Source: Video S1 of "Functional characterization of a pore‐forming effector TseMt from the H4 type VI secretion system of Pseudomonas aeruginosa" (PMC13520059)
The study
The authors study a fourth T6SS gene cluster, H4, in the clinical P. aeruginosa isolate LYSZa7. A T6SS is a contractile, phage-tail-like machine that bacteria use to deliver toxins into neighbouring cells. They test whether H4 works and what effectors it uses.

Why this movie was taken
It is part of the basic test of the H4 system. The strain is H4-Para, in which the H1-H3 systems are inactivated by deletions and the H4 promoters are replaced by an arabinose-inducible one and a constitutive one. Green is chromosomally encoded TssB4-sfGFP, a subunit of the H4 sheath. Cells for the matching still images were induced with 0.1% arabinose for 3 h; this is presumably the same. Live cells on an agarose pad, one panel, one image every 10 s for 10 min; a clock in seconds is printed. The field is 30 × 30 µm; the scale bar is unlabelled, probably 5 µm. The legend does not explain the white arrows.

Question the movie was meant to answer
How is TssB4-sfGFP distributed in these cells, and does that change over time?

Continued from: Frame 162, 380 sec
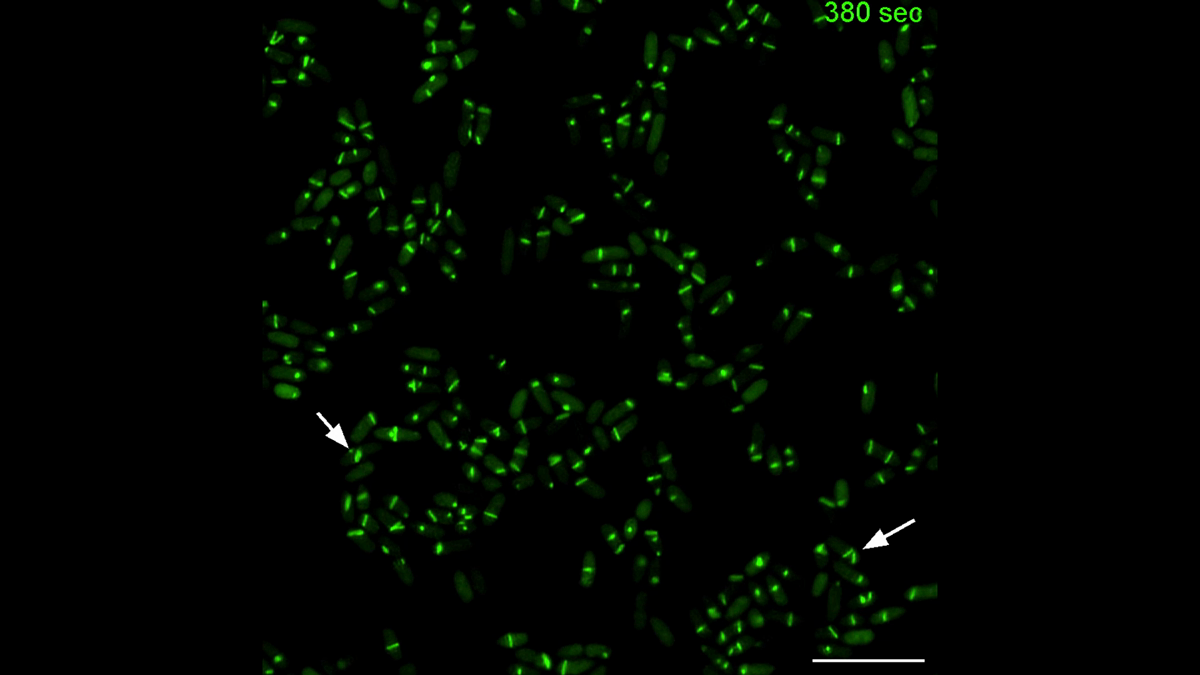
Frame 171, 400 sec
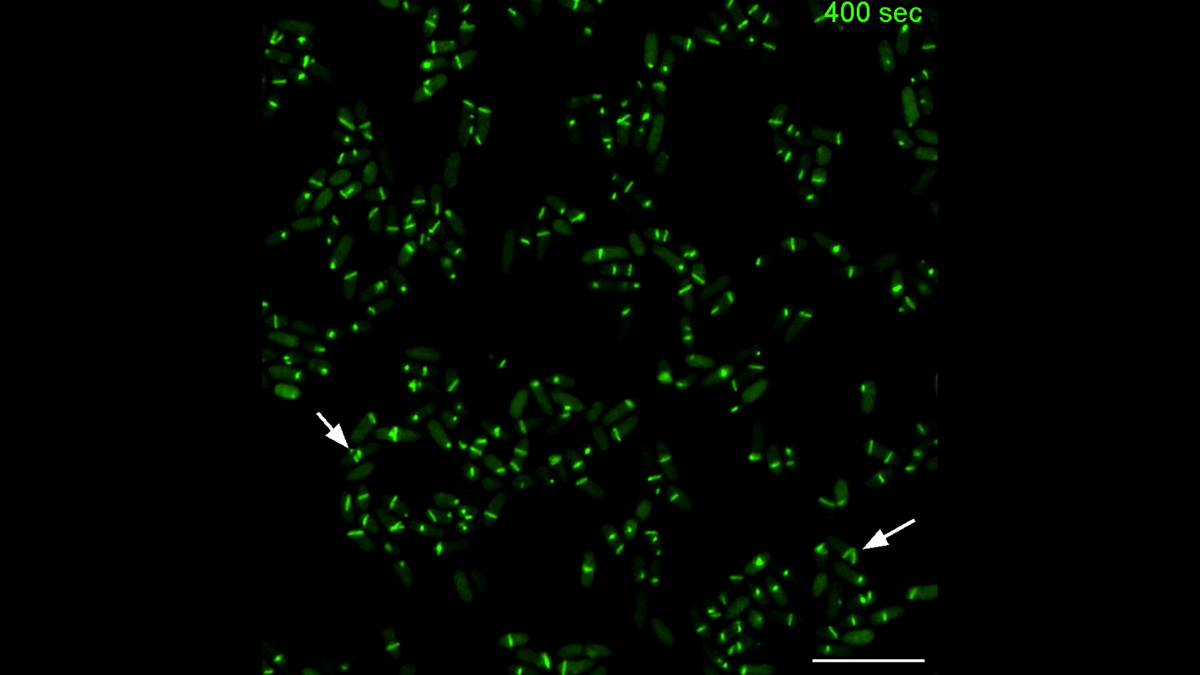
Two more H4 sheaths make contraction-like jumps, so apparent firing is not peculiar to the arrowed cells. Just below a bright, mostly diffuse cell right of centre, a rod that has held about 0.5 µm becomes by 400 s a compact body of about 0.33 µm, with peak brightness up by about half. Shortening with brightening is what contraction should show at this sampling and is hard to get from defocus. In a cell of the central cluster, a slender bar that held through 390 s is likewise replaced by 400 s with a short body at the pole, beside a bright focus belonging to its neighbour.

In the left-arrowed cell, the sheath that shortened by 370 s is already dimmer beside its intact partner, which suggests subunits are leaving it.

The dim cell of the lower central group, whose bar contracted by 220 s and then went hazy, shows a spot again by 390-400 s, displaced towards the other pole. This may be the remnant returning to focus or a new start.

In the large cell near the top left the new rod has reached about 0.4 µm. The right-arrowed cell keeps its two rods meeting in a V, and most other sheaths hold far longer than these changes take.

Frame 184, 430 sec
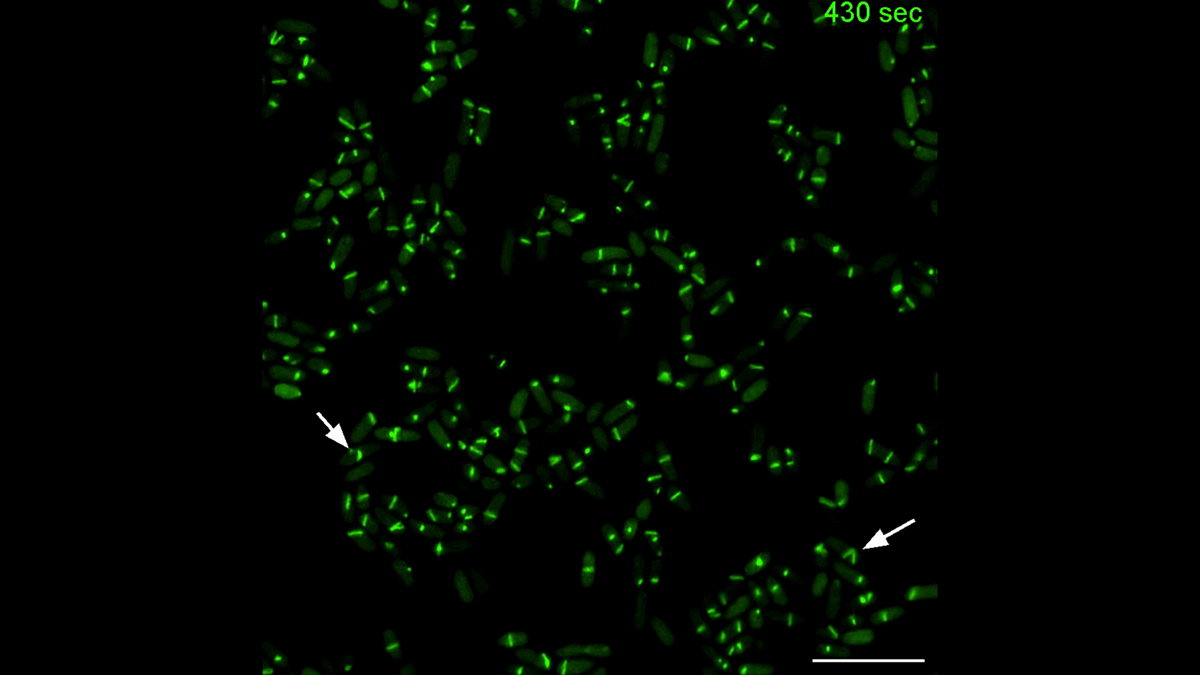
In the left-arrowed cell, H4 has replaced one sheath with another. The contracted remains of the old bar are gone by 410 s, about 40 s after it shortened, leaving only the newer sheath, which now stands as the cross-cell bar; the small spot towards the pole persists. The bar returning to view is thus the partner that began growing at about 200 s, not a contracted sheath extending again, and its slight changes of apparent length are probably tilt. Loss of the contracted sheath and survival of the extended one fits selective disassembly, the job of ClpV in other T6SSs.

In the large cell near the top left, the new rod spans the cell width by 430 s. It grew from about 0.2 to 0.5 µm in some 80 s, about 4 nm/s, against 38 nm/s in *V. cholerae* (PMC5511345). H4 assembly therefore looks slow here.

Near the right edge, the body that contracted by 330 s becomes hazy by 420-430 s, again as recycling predicts. Right of centre, the compact body formed by 400 s stays bright, with a faint spot at the other end of its former length. In a central cell with a focus at each end, one focus moves inwards.

The right-arrowed V and most cross-cell bars persist.

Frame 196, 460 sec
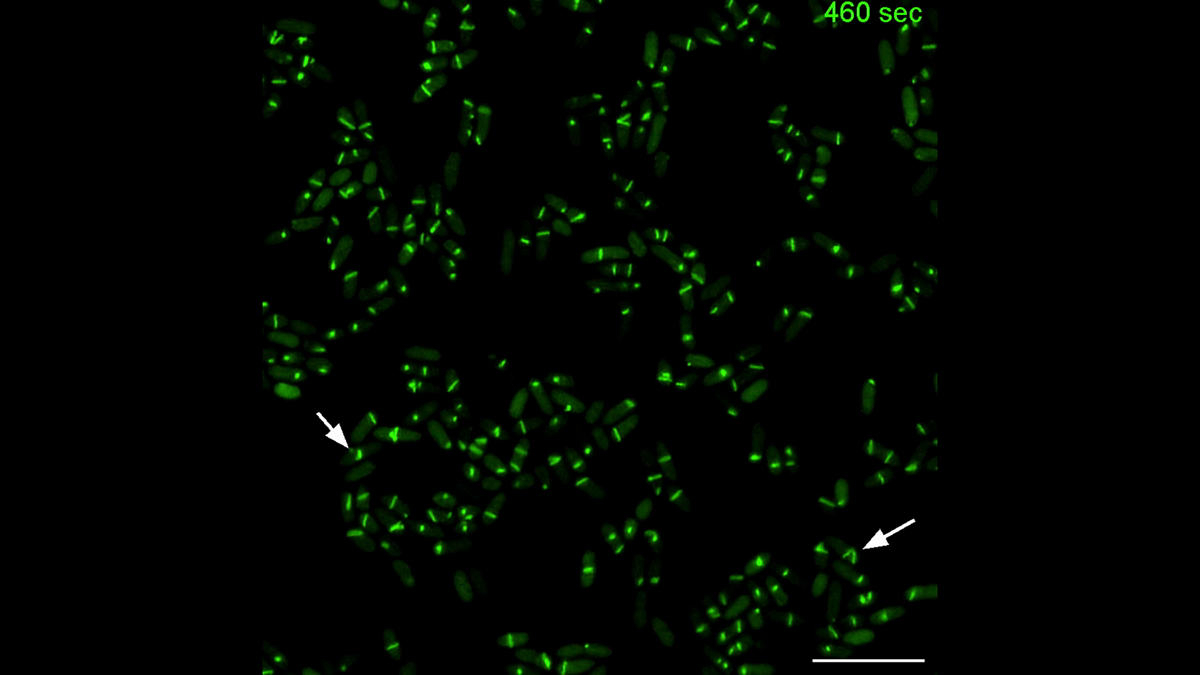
One H4 sheath has now passed through what looks like a whole cycle. In the elongated cell near the right edge of the field, the mid-cell structure that grew from about 190 s, spanned the cell by 260 s and shortened by 330 s fades through a haze and is gone by 450 s, while a separate structure at the pole remains. From first spot to disappearance this takes about 260 s, longer than the average 140 s reported for TssB structures in *P. aeruginosa* PAO1 (PMC6657622). Disassembly is the likely last step, though ClpV is not imaged.

Other contracted bodies persist or move. Right of centre, the compact body formed by 400 s is still bright, and it has rotated and shifted, so it no longer seems held where the bar stood. In the central cluster, the body formed from a bar by 400 s is a mobile haze. At the lower edge of the left-hand group, the wandering focus has dimmed into an even cytoplasm, probably dissolving.

Bars that blur into hazy caps at 460 s, in the isolated upper pair and in two parallel cells of the central cluster, may only be tilting or defocused; the upper-pair bar blurred and recovered before.

The left-arrowed cell keeps its newer bar and faint spot, and the right-arrowed cell its V.

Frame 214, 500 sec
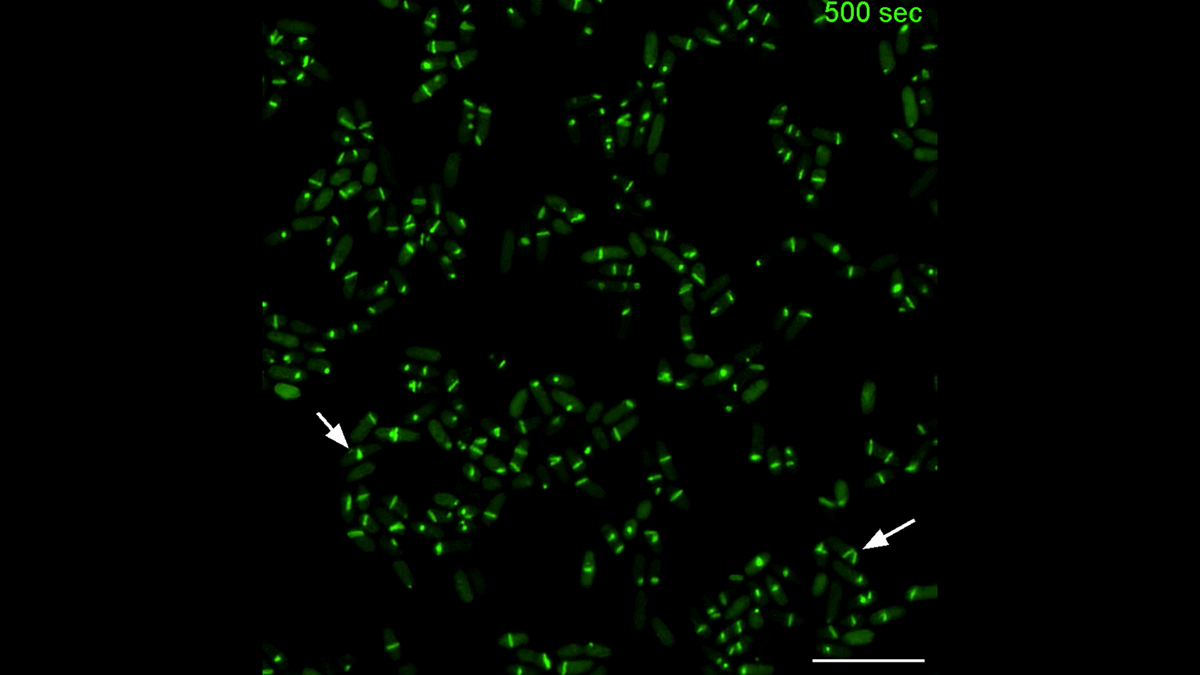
Contracted H4 sheaths can come loose and travel. At the edge of the left-hand upper group, the short bright rod formed by 250 s leaves the side of the cell where its bar stood and by 490-500 s lies along the opposite side, still compact. It has survived about 250 s since shortening. A sheath still fixed to its membrane complex should not cross the cell, so it has probably detached, and its slow recycling suggests that dismantling, rather than firing, limits how fast this cell clears spent TssB4. The compact body right of centre likewise keeps its shape while shifting.

The large cell near the top left shows the contrast: its older focus slips past the newly built cross-cell bar and on towards the far pole, while the bar stays in place as an anchored, extended sheath would.

Movement and focus also explain apparent losses. A solitary cell right of centre ends mostly diffuse after losing a bright focus, but that structure has wandered and gone hazy before and come back. In the isolated upper pair, the bar that was hazy at 460 s is sharp again, so it was not dismantled; a blurred bar in the right-hand upper cluster also sharpens.

Both arrowed cells and most extended sheaths are unchanged.

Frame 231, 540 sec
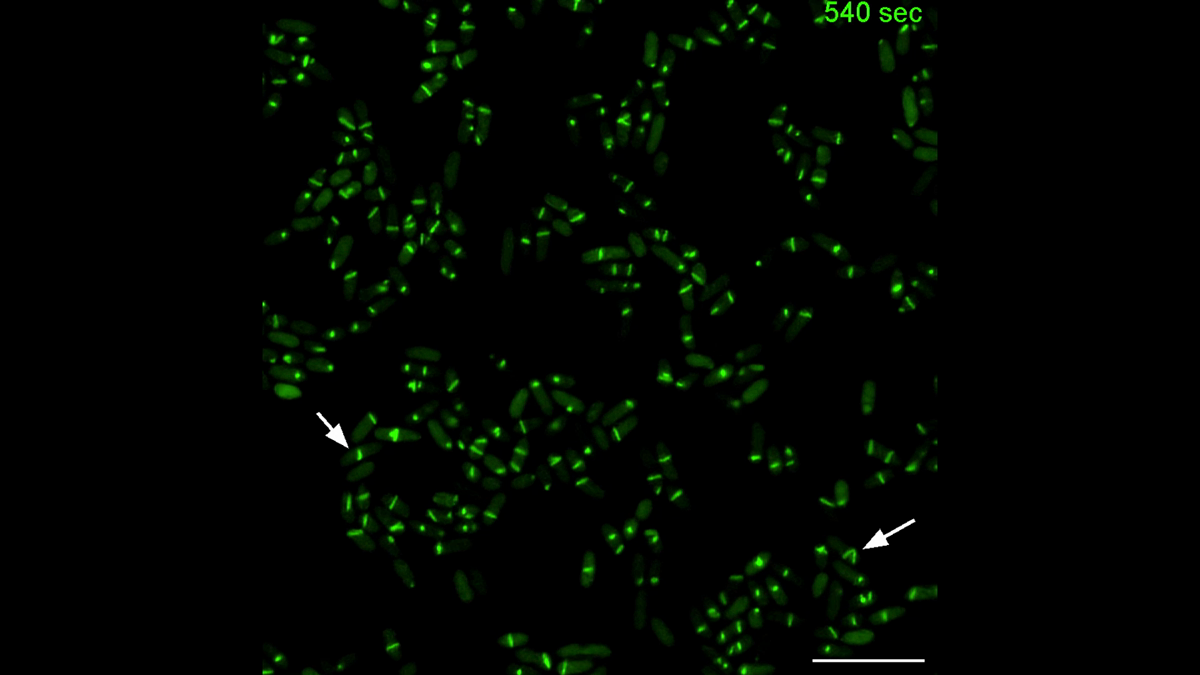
H4 sheaths that shortened earlier now lose their compact form. Right of centre, the body that contracted by 400 s stays sharp to 530 s and is only a haze by 540 s. At the edge of the left-hand upper group, the loose rod that contracted by 250 s becomes a broad haze at 530 s, with a dim streak at 540 s. Release of subunits from contracted sheaths by ClpV would look like this, some 140 and 280 s after shortening. Both bodies are mobile, however, so part of the haze may be a remnant outside the focal plane, and complete disassembly is not shown.

The wide spread of delays fits slow, uneven recycling. In PAO1, TssB structures take about 120 s to disassemble (PMC6657622), so the first case is not unusual and the second is slow.

Extended sheaths behave differently. The left-arrowed cell now has one clear bar, the newer sheath, the small spot left near the old bar's end having faded. The right-arrowed cell keeps its two rods, the new bar in the large cell near the top left stays full length, and most other cross-cell bars persist, so the extended state is much more stable here than the contracted one.

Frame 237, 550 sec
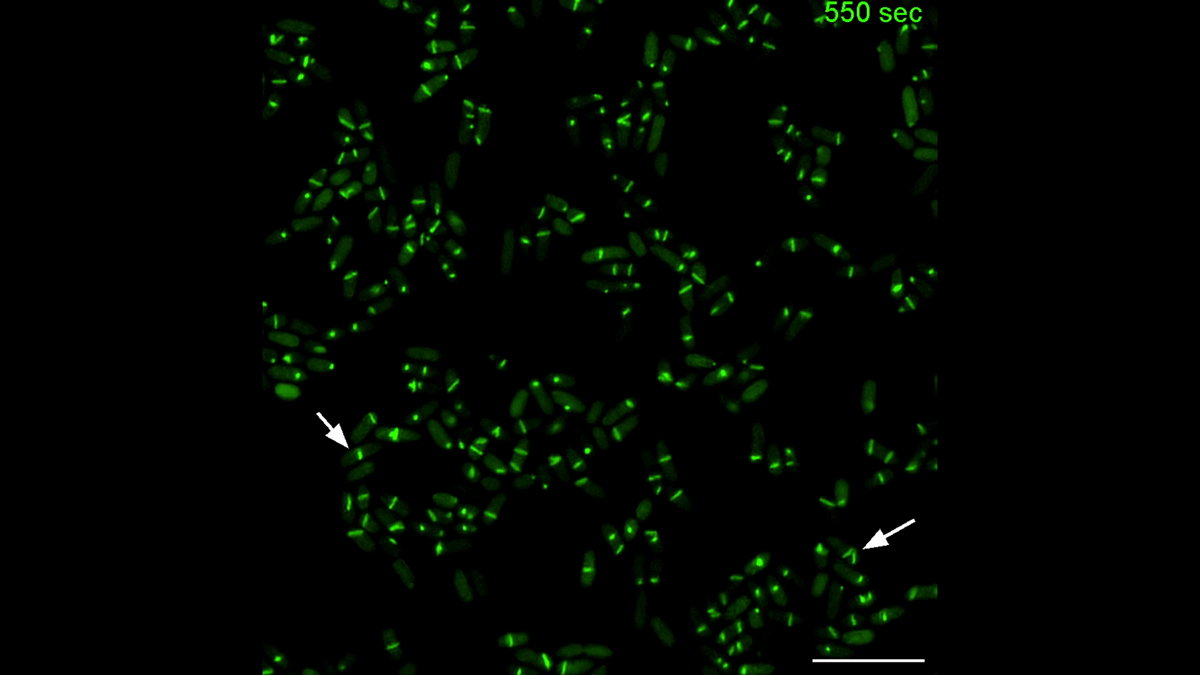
H4 changes little in this 10 s step, and what changes is mostly TssB4 that was already loose. At the edge of the left-hand upper group, the dim oblique streak of 540 s is a broad haze at 550 s. This is the sheath that shortened by 250 s and later detached, so firing and dismantling do not have to fit into one interval; it is near the end of a slow decline or turning out of focus. Right of centre, the cell that lost its compact body by 540 s stays hazy, which fits continued dispersal.

A few foci change outline in the upper central and central clusters. They had already been wandering, so a new round or polar focus here is no sure sign of contraction or assembly.

The left-arrowed bar, the right-arrowed V and most other extended sheaths hold, so turnover stays confined to a minority of sheaths and unsynchronised.

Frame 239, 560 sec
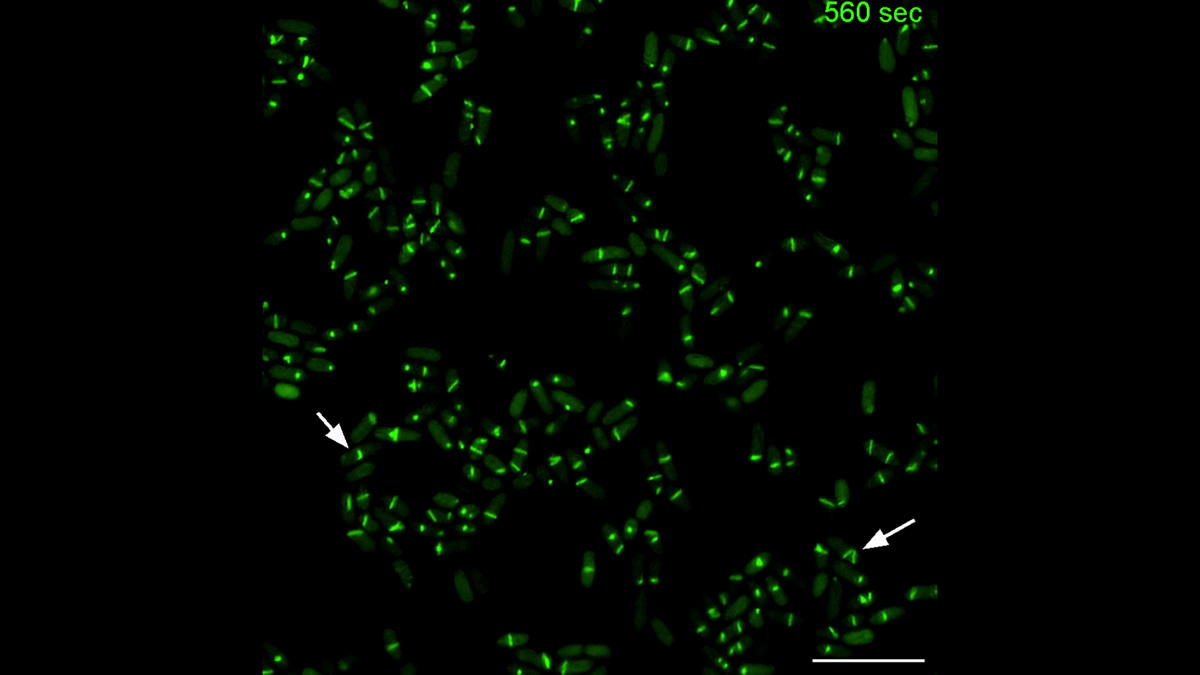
H4 shows no clear new contraction in this 10 s step. In the cell just above the left-arrowed one, a sharp cross-cell TssB4 bar near the pole becomes a broader, hazier cap, but the same bar has blurred in single images several times before and recovered, for example at 330 and 520 s. A sheath tethered near a curved pole, tilting in and out of the focal plane, explains this better than firing.

Two cells in which sheaths contracted earlier, at the edge of the left-hand upper group and right of centre, remain hazy, which strengthens the case that subunits are dispersing from them. A focus in a dim cell of the upper central region shifts again, so the polar focus there at 550 s reflected a mobile structure rather than assembly.

The V in the upper central cluster, built by 130 s, is still two rods although softer in this image. Both arrowed cells and most other extended sheaths hold.

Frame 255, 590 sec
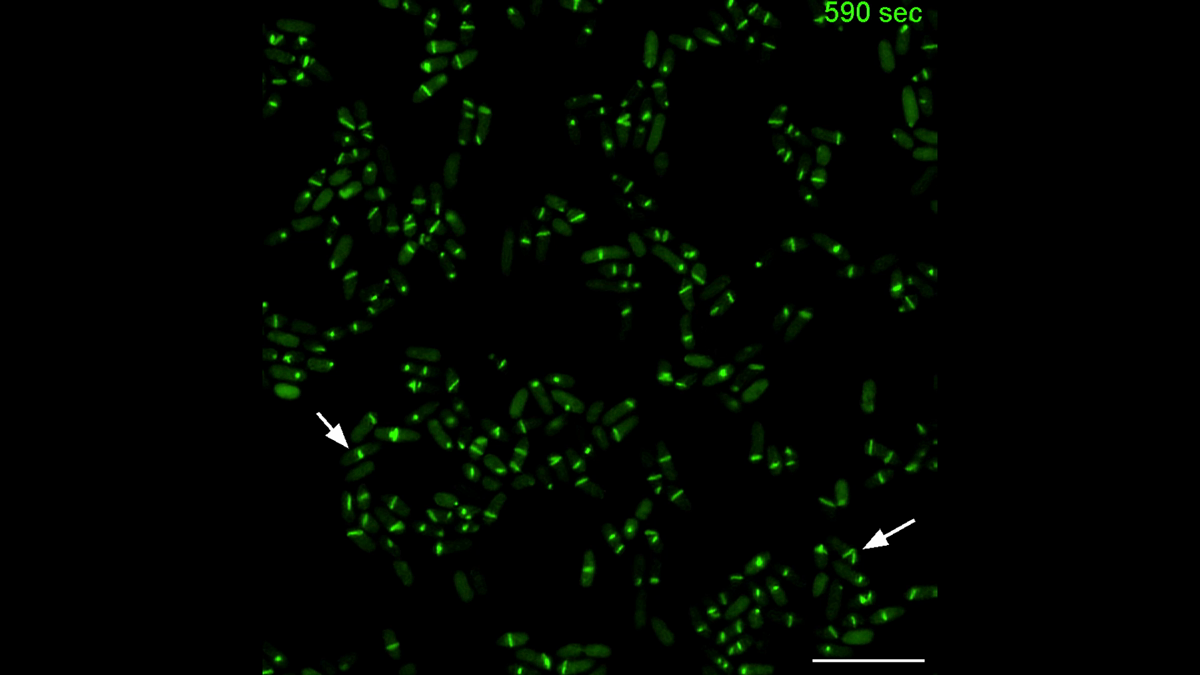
H4 approaches the end of the movie as a mixed, unsynchronised population, with TssB4 still passing between states in a minority of cells. In the upper central cluster, a cross-cell bar beside a compact focus is replaced at 570 s by a single compact mass that is still there at 590 s. The bar may have contracted onto its neighbour, although the two could also overlap.

Assembly probably continues: in the left-hand upper group, a cell that was diffuse for most of the movie has a focus by 590 s. At the lower edge of that group, two neighbouring cells with hazy signal show short, sharp structures by 590 s; such sudden sharpening side by side could be sheaths or loose remnants returning to focus. Below the left-arrowed group, a cell with faint specks becomes evenly diffuse, consistent with subunit release.

The cell beside the left arrow keeps the thick central body made when its polar structure merged with it by 310 s, and the bar in the cell just above the left-arrowed one is sharp again, so its blurring at 560 s was tilt or defocus. The right-arrowed V, the left-arrowed cell's newer bar and most other bars persist, so most extended sheaths are long-lived while a few have contracted.

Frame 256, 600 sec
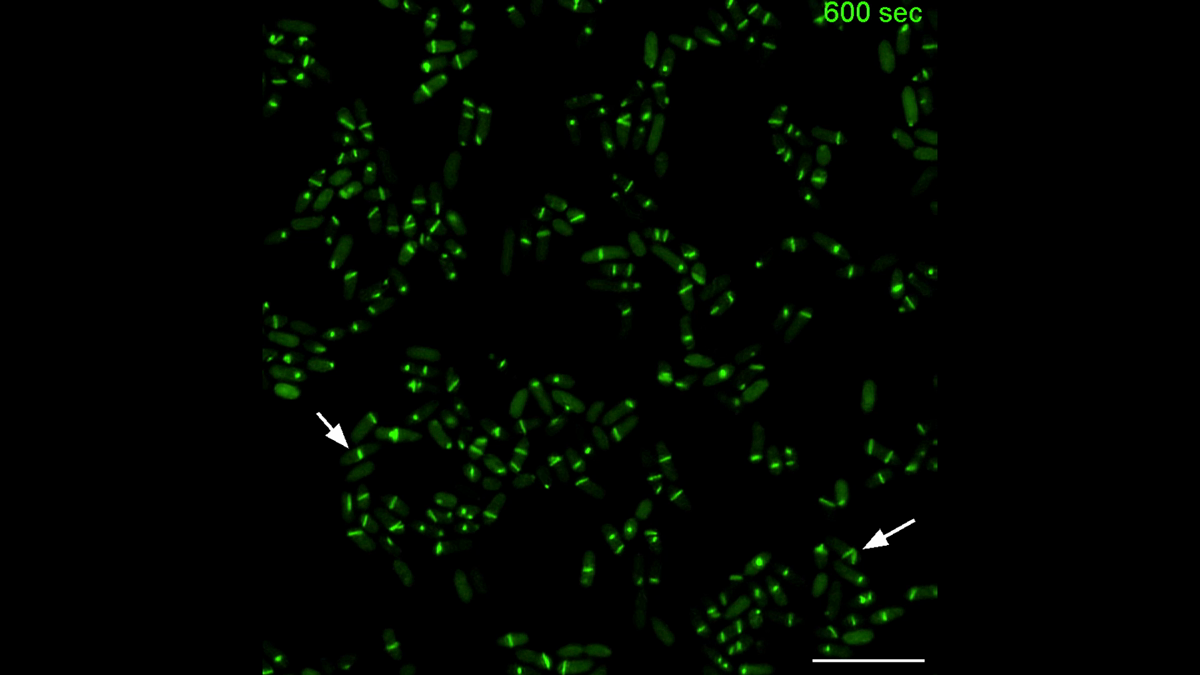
H4 changes little in this last 10 s, and most TssB4 stays in the structures that held it. The left-arrowed cell's newer bar, the right-arrowed V and most other extended sheaths persist, as expected if assembled sheaths wait, ready or stalled, far longer than one interval. Over the whole movie, 34 of 36 well-isolated bars present at the start kept at least three quarters of their length.

A few loose structures sharpen. In the central cluster, the haze left by the bar that contracted by 400 s shows a short oblique streak again, and the cell right of centre that went hazy by 540 s regains a small spot. The contracted sheaths in these two cells may therefore not have been fully dismantled, some of their haze having been a remnant out of focus; new assembly is also possible.

The movie therefore supports slow assembly, abrupt contraction and later loss or loosening of TssB4-sfGFP sheaths in a few cells, amid many that hold still. Secretion is not imaged, so whether those contractions delivered effectors remains untested.

